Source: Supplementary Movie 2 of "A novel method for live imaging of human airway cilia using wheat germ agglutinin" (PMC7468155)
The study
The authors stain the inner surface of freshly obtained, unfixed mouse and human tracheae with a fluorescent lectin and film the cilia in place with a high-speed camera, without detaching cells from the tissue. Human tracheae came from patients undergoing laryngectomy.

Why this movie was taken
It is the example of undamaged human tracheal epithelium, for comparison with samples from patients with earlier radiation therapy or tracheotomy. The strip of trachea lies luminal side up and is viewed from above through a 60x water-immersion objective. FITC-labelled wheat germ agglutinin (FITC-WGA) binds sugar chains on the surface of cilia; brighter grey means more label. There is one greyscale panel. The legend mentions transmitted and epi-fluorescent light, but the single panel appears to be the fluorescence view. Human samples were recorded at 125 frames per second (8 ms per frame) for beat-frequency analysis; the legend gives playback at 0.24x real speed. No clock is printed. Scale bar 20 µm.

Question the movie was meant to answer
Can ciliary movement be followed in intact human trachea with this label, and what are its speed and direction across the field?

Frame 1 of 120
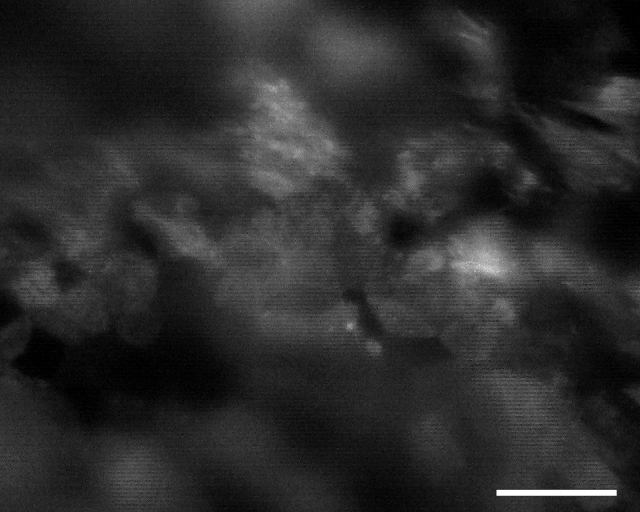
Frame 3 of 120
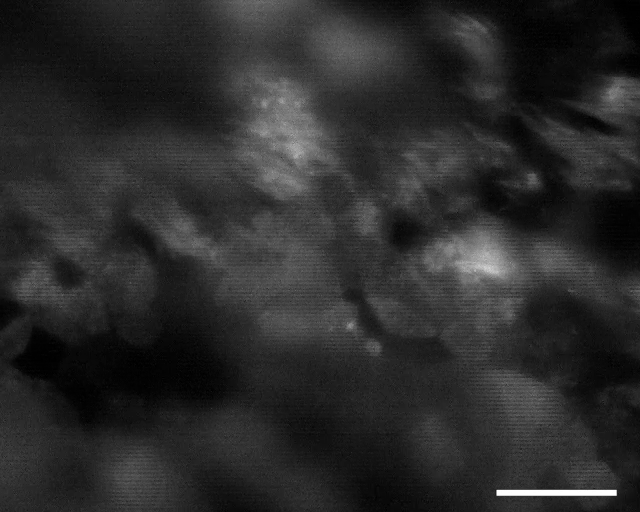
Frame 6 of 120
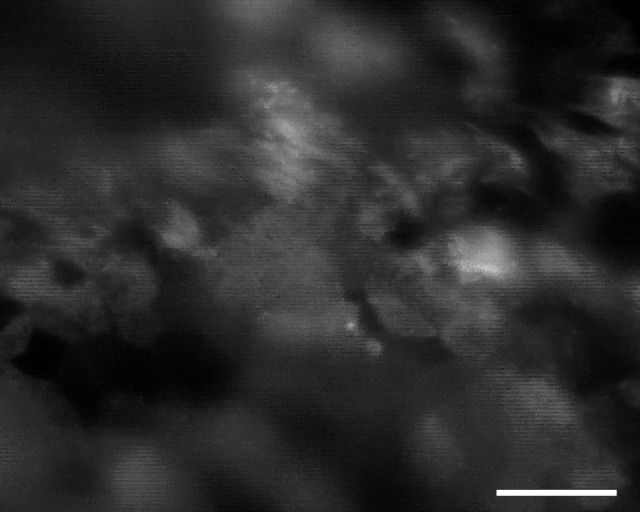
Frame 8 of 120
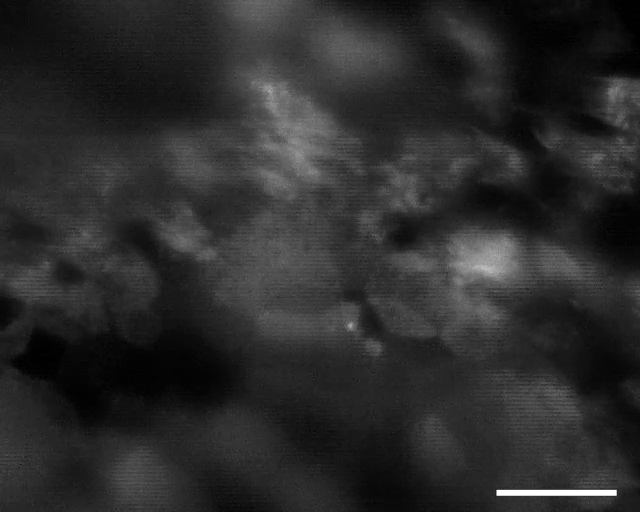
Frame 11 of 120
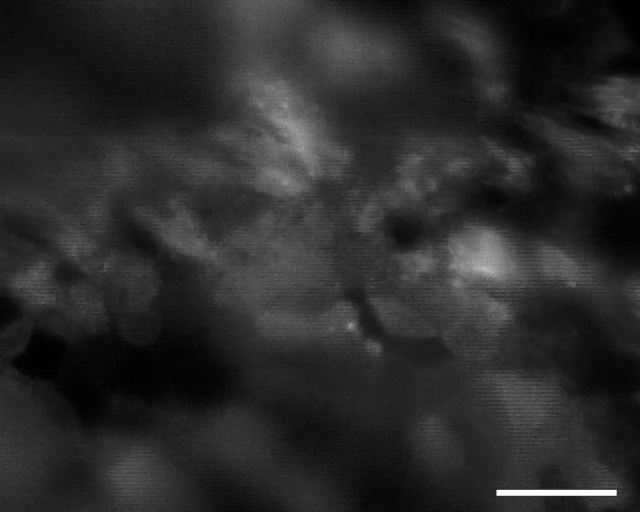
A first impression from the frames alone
A slow ciliary group keeps near-constant time at about half the rate of nearby cilia. The kymograph shows six surges, with collapses near frames 10, 30, 50, 71, 91 and 111. The intervals are about 20, 20, 21, 20 and 20 frames, so roughly 6.2 Hz at 8 ms per frame, varying by about one frame. A failing or obstructed cell might be expected to beat irregularly; this one is slow but steady. It could be a separate cell with a low intrinsic rate, a cell slowed by local mucus load, or a group that enters focus only on alternate beats of about 12.5 Hz.

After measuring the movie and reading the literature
One slow, steady ciliary tuft among faster neighbours
In one second of film of a human windpipe, one bright tuft of cilia beat six times while cilia a few micrometres away beat eleven to thirteen times, but other slow patches exist in the same field and in mouse windpipe, so it looks like ordinary patch-to-patch variation.

First, what cannot be tested here: there is no cell border, second focal plane, longer film or drug, and only one undamaged human field. The cause of the slow rate is therefore unknown, and 'one cell' is an inference.

The observation itself holds. The upper right face of the brightest tuft surges six times in 120 frames, at intervals of 19.5-21.2 frames: 6.2 Hz with 3% variation. Random traces of similar smoothness never came close. Saturation and compression jumps do not explain it. Cilia beside it beat at 11.2-12.9 Hz. The slow zone is only part of the tuft: 29 of 55 moving blocks repeat every 20 frames, while the left edge follows an 11-frame beat and the core is barely periodic.

What is the group doing? Over its cycle it drifts rightward for about 75-80 ms, sweeps left in about 32 ms, then almost rests for about 50 ms. The paper's direction plot for this sample points to 150-180 degrees, so the sudden collapse is probably the effective stroke and the surge the recovery stroke. Is every second beat hidden? Probably not. In the tight box, 6 of 6 cycles have one strong leftward sweep, and in all 5 complete mid-cycles the leftward motion is under 10% of it; the face trace stays within 3.3-4.5% of its height. Against this, a box nearer the fast left edge shows mid-cycle leftward motion in 2 of 5 cycles, and in the upper strip the largest single sinusoid is 12.4 Hz. That strip still repeats at 20 frames, not 10. Spill-over and harmonics explain both, but another focal plane would be needed to close the question.

The tuft is not a unique half-rate clock. Patches at 6.8, 7.4 and 8.3 Hz lie nearby, and 9.8% of 3158 fitted blocks are below 8 Hz. Neighbours differ among themselves, so the factor near two is not a lock. Its regularity is also ordinary: six patches vary by 2-7%. Mouse Movie 1 has a similar mixture, 9.5% below 8 Hz; Movies 3 and 4 were not testable. Brightness does not predict rate in 108 human or 114 mouse patches, so lectin load is not a general cause, though it could act in this tuft.

The source paper gives a field mean of about 12 Hz and no local rates in its text or Figures 2-5. Patchy, stable frequencies that match single cells are known in zebrafish nose, and patchy maps in human airway cultures. What remains is one tidy in situ human example of a known kind.

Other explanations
1. A 12.5 Hz beat with alternate strokes hidden by focus: about 5%. For: 12.3 Hz component (R2 0.16 in the face), dominant single sinusoid in the upper strip, and mid-cycle motion in 2 of 5 cycles near the left edge. Against: flat mid-cycle face trace and flow, 5 of 5 cycles; 12.3 and 18.5 Hz are harmonics of a spiky 6.2 Hz wave. The decisive test, another focal plane, cannot be run.
2. Exact 2:1 locking to neighbours: about 3%. Against: four neighbours at 11.2, 11.6, 12.5 and 12.9 Hz share no common double rate; other slow patches are at 6.8, 7.4, 8.3 Hz.
3. Lectin or mucus load as the cause of the slow rate: about 20%, compatible with the best explanation, untested here. For: brightest tuft; paper reports ~15% slowing by WGA in mouse. Against a general rule: brightness and frequency uncorrelated in 108 human patches (rho -0.04) and 114 mouse patches (rho -0.06). Brightness also depends on focus.
4. Compression, bleaching or timing artefact: under 2%. Rates of 6-13 Hz coexist in the same frames.
5. Passive shaking by other cilia: about 5%. Against: none of the measured faster neighbours has this rate and amplitude peaks in the tuft.

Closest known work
Nearest: PMC9940908 (opened at passages): zebrafish nose; beat frequency is patchy, patches match single cells better than the carpet, stay stable over 10 min and across focal planes. Same: adjacent patches at different steady rates. Differs: species, tissue, method.
PMC13672628 (opened at passages): human airway cultures with patchy frequency 'activity maps'. Differs: culture, no single slow group followed.
PMC11312401 (opened at passages): isolated mouse tracheal cilia; slower beat at low pH with longer intervals between beats (31 ms at pH 8.0, 234 ms at 7.0), recovery-stroke time constant. Differs: demembranated single cilia.
PMC10394421 (opened at passages): frequency distributions within fields of human airway culture; a method.
PMC3607980 (opened at passages): ciliaFA; respiratory cells at 3-18 Hz, so 6 Hz is within range.
Left as new: one in situ example in fresh human trachea, with its stroke timing.

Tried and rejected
Hidden alternate beat: disfavoured, not excluded. Exact 2:1 ratio: rejected. Brightness predicting slow rate: no correlation. Rest phase as sole cause of slowness: not supported, since strokes in both directions are longer too in slow windows (5.5-7 Hz: left 47, right 61, rest 37 ms; 13-15 Hz: 25, 33, 11 ms; overlapping windows, the tuft itself did not pass the filter). First mouse segmentation crossed a cut, replaced. Three-harmonic fits between 4 and 9 Hz can accept a 12.5 Hz signal through the second harmonic, and two control regions scored high (bright spot 0.79, scale bar 0.65 at SD 0.35), so the claim rests on the dominant fundamental (R2 0.73), lag tests and counts of cycles.

